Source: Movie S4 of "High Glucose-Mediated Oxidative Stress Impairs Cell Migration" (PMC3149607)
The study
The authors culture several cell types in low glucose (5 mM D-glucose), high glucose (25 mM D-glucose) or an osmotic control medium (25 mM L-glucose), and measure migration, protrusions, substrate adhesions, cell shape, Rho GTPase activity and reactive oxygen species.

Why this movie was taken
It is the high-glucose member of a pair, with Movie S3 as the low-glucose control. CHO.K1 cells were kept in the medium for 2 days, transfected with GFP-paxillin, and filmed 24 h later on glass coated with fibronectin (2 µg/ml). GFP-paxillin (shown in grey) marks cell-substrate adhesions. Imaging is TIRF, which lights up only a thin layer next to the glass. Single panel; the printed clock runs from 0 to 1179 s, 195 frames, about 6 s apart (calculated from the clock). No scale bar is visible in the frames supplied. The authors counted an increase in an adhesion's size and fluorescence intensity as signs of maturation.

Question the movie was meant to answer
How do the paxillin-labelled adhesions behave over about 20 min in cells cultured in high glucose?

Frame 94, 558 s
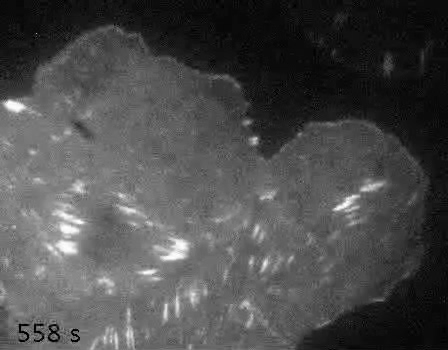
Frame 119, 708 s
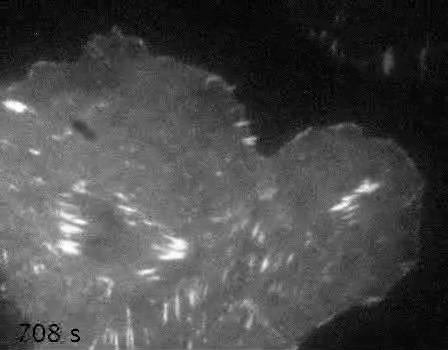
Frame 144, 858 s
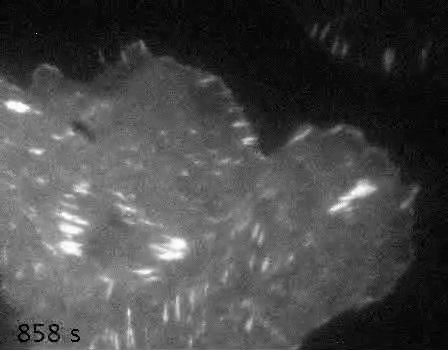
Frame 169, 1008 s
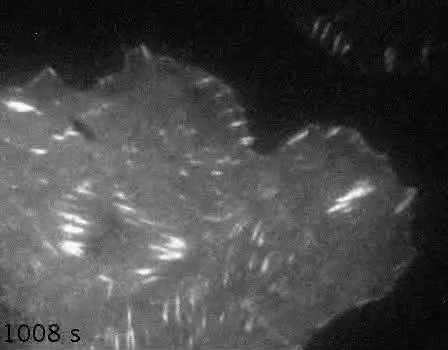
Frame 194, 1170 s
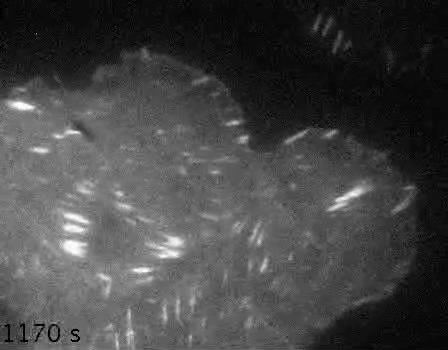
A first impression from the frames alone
Late small adhesions appear within the outer part of the lobe's footprint at time zero. Seen: the roughly ten small adhesions that become distinct after about 680-770 s are not spread evenly under the lobe. By eye in the fixed close-up, most lie in the outer half of the area the rounded lobe already covered at 0 s, or just at its old front. The membrane that spread beyond that footprint stays almost free of interior adhesions. Inference: local residence time on fibronectin, or something left at the old front (retained integrins, reorganised matrix, old actin arcs), may prime adhesion assembly about 10 min later. The earlier notes call the site 'behind a stopped edge'; an old-contact explanation makes a different prediction. Alternatives are a fixed distance from the current edge, the lamella boundary, or chance in one lobe.

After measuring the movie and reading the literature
Late inner adhesions flare from faint earlier dots
In one lobe of one high-glucose cell, about 15 small attachments brighten deep under the cell more than ten minutes into the film; they show no proven link to the lobe's starting outline, and about 9 of the 15 brighten where a very faint dot had already been for minutes.

What is missing comes first. Only one lobe of one cell shows this event, actin and force were not imaged, and the one other paxillin movie does not repeat it. Cause is therefore untested.

The first reader saw small paxillin adhesions appear late, deep under the middle lobe of a spreading high-glucose CHO cell, and thought they marked the area the lobe covered at time zero.

The late adhesions are real. Distinct interior spots rise from 1-4 to 11-16 after about frame 120, while gains elsewhere in the cell decline. Grey level and the brightness and sharpness of old adhesions show no matching step, so this is local.

The position claim is weak. Of 15 births, 33-47% fall inside the time-zero outline, which covers 28-35% of the area. They straddle it: two thirds lie within 15 px and one lies more than 15 px beyond. That looks notable against scattered points, but shifting the pattern as a block gives p of 0.22-0.28. Outlines from the next half-minute, edge distance and image height do almost as well. One lobe cannot separate these ideas; old contact is neither supported nor excluded.

Many of the adhesions were not new when they became obvious. Nine of 15 sites were in the brightest tenth of their neighbourhood in at least one early window, six in both, and three showed nothing. Run forwards, 6 of 11 early faint dots later flared, against 12% by chance. The excess builds up over minutes and is absent at unrelated points, so it is not a fixed pattern on the glass. But about half the early dots never flare, and nine births elsewhere in the cell and nine new peaks in the low-glucose movie show no clear excess. The 'ten-minute delay' is thus partly a detection delay in this lobe.

In order of time, flank adhesions brighten first (half-rise frame 60), lobe area peaks near frame 70 and then shrinks, and the interior sites rise at frames 109-152, none before the peak. The elongated ones lie parallel to the flank adhesions. Reinforcement by contractile bundles fits, but a lag of 4-8 minutes is long and the sequence happened once.

The source figure shows this cell with the interior adhesions visible but unmarked; text and arrowheads concern the edge. Barely visible interior adhesions that grow with a new ventral bundle are already described (PMC7877910), and maturation after the lamellipodium stops is described for filopodia adhesions (PMC4167701). What remains new is only setting and timing: a modest case of a known kind.

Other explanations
1. Residence time or something left at the old front (first reader): about 10%. For: 10 of 15 births within 15 px of the old outline, 1 of 15 far beyond. Against: not significant with clustering preserved, nothing detectable beyond edge distance, next outlines do as well; no dwell effect (0-8 frames at 14 of 15 sites, domain median 3). Not excluded: the test has little power with one lobe.
2. Lamella zone deep behind the edge, no history: about 25%. For: births lie deeper than the domain (median about 68 against 48 px). Against: precursors at particular points show depth alone does not set the sites.
3. Nascent adhesions deposited by the passing front and kept faintly: a possible source for a few sites (kymograph at y131,x192), not general, since frames 11-30 show no significant excess.
4. Focus, illumination or codec artefact: about 5%.
5. Adhesive actin wave, fibrillar adhesion or other: about 10%; no moving front in the kymographs, no marker.

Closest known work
PMC7877910 (opened, passages), nearest: TIRF of migrating U2OS cells and MEFs, cortical stress fibres form de novo and 'nascent, initially barely visible' vinculin adhesions grow at both ends. Same: interior, faint then growing. Differs: actin and vinculin imaged, mostly under the nucleus, no link to lobe arrest. Left as new here: only the setting and timing, a burst in a CHO lobe minutes after it stops.
PMC4167701 (opened, passages): beta3-integrin filopodia shaft adhesions mature only where the lamellipodium stops or cycles; those overrun without pausing disassemble. Differs: filopodia, at the edge.
PMC8009661 (opened, passages): CHO-K1 TIRF, maturing and non-maturing nascent adhesions; the maturing class forms at the protruding edge; no late interior flare in the passages read.
PMC2535565 (opened, passages): 194 of 194 new YFP-paxillin sites in 8 spreading cells lay outside the outermost adhesion line; this burst differs in appearance.
PMC10435235 (opened, passages): phospho-Cas and inactive integrin precede vinculin by about a minute; here the early dot already carries paxillin and the delay is minutes.
PMC5694213 (opened, passages): Rho-kinase reactivation builds central adhesions; drug-driven.
PMC3206032 (opened, passages): adhesive actin waves with paxillin; they propagate.
PMC12642665 (opened, abstract and opening): stress fibre stabilises a growing adhesion.

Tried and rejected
Time-zero outline enrichment at three thresholds, random and block-shift nulls (not significant with clustering kept). Other outlines (equal). Fixed distance from the edge (27-84 px). Front dwell. Focus change. Fixed light pattern. Whole-cell birth histogram: its windows force births to mid-movie; replaced by sliding windows. First S3 mask too loose; replaced in a check. First t=0 mask filled the gap between lobes; replaced. Residence map saturates for sites covered from the start. Precursors elsewhere in the cell (9 births) and in S3 (9 peaks): no clear excess. My earlier statement that most traces rise at frames 100-135 was loose: half-rise is 109-152.

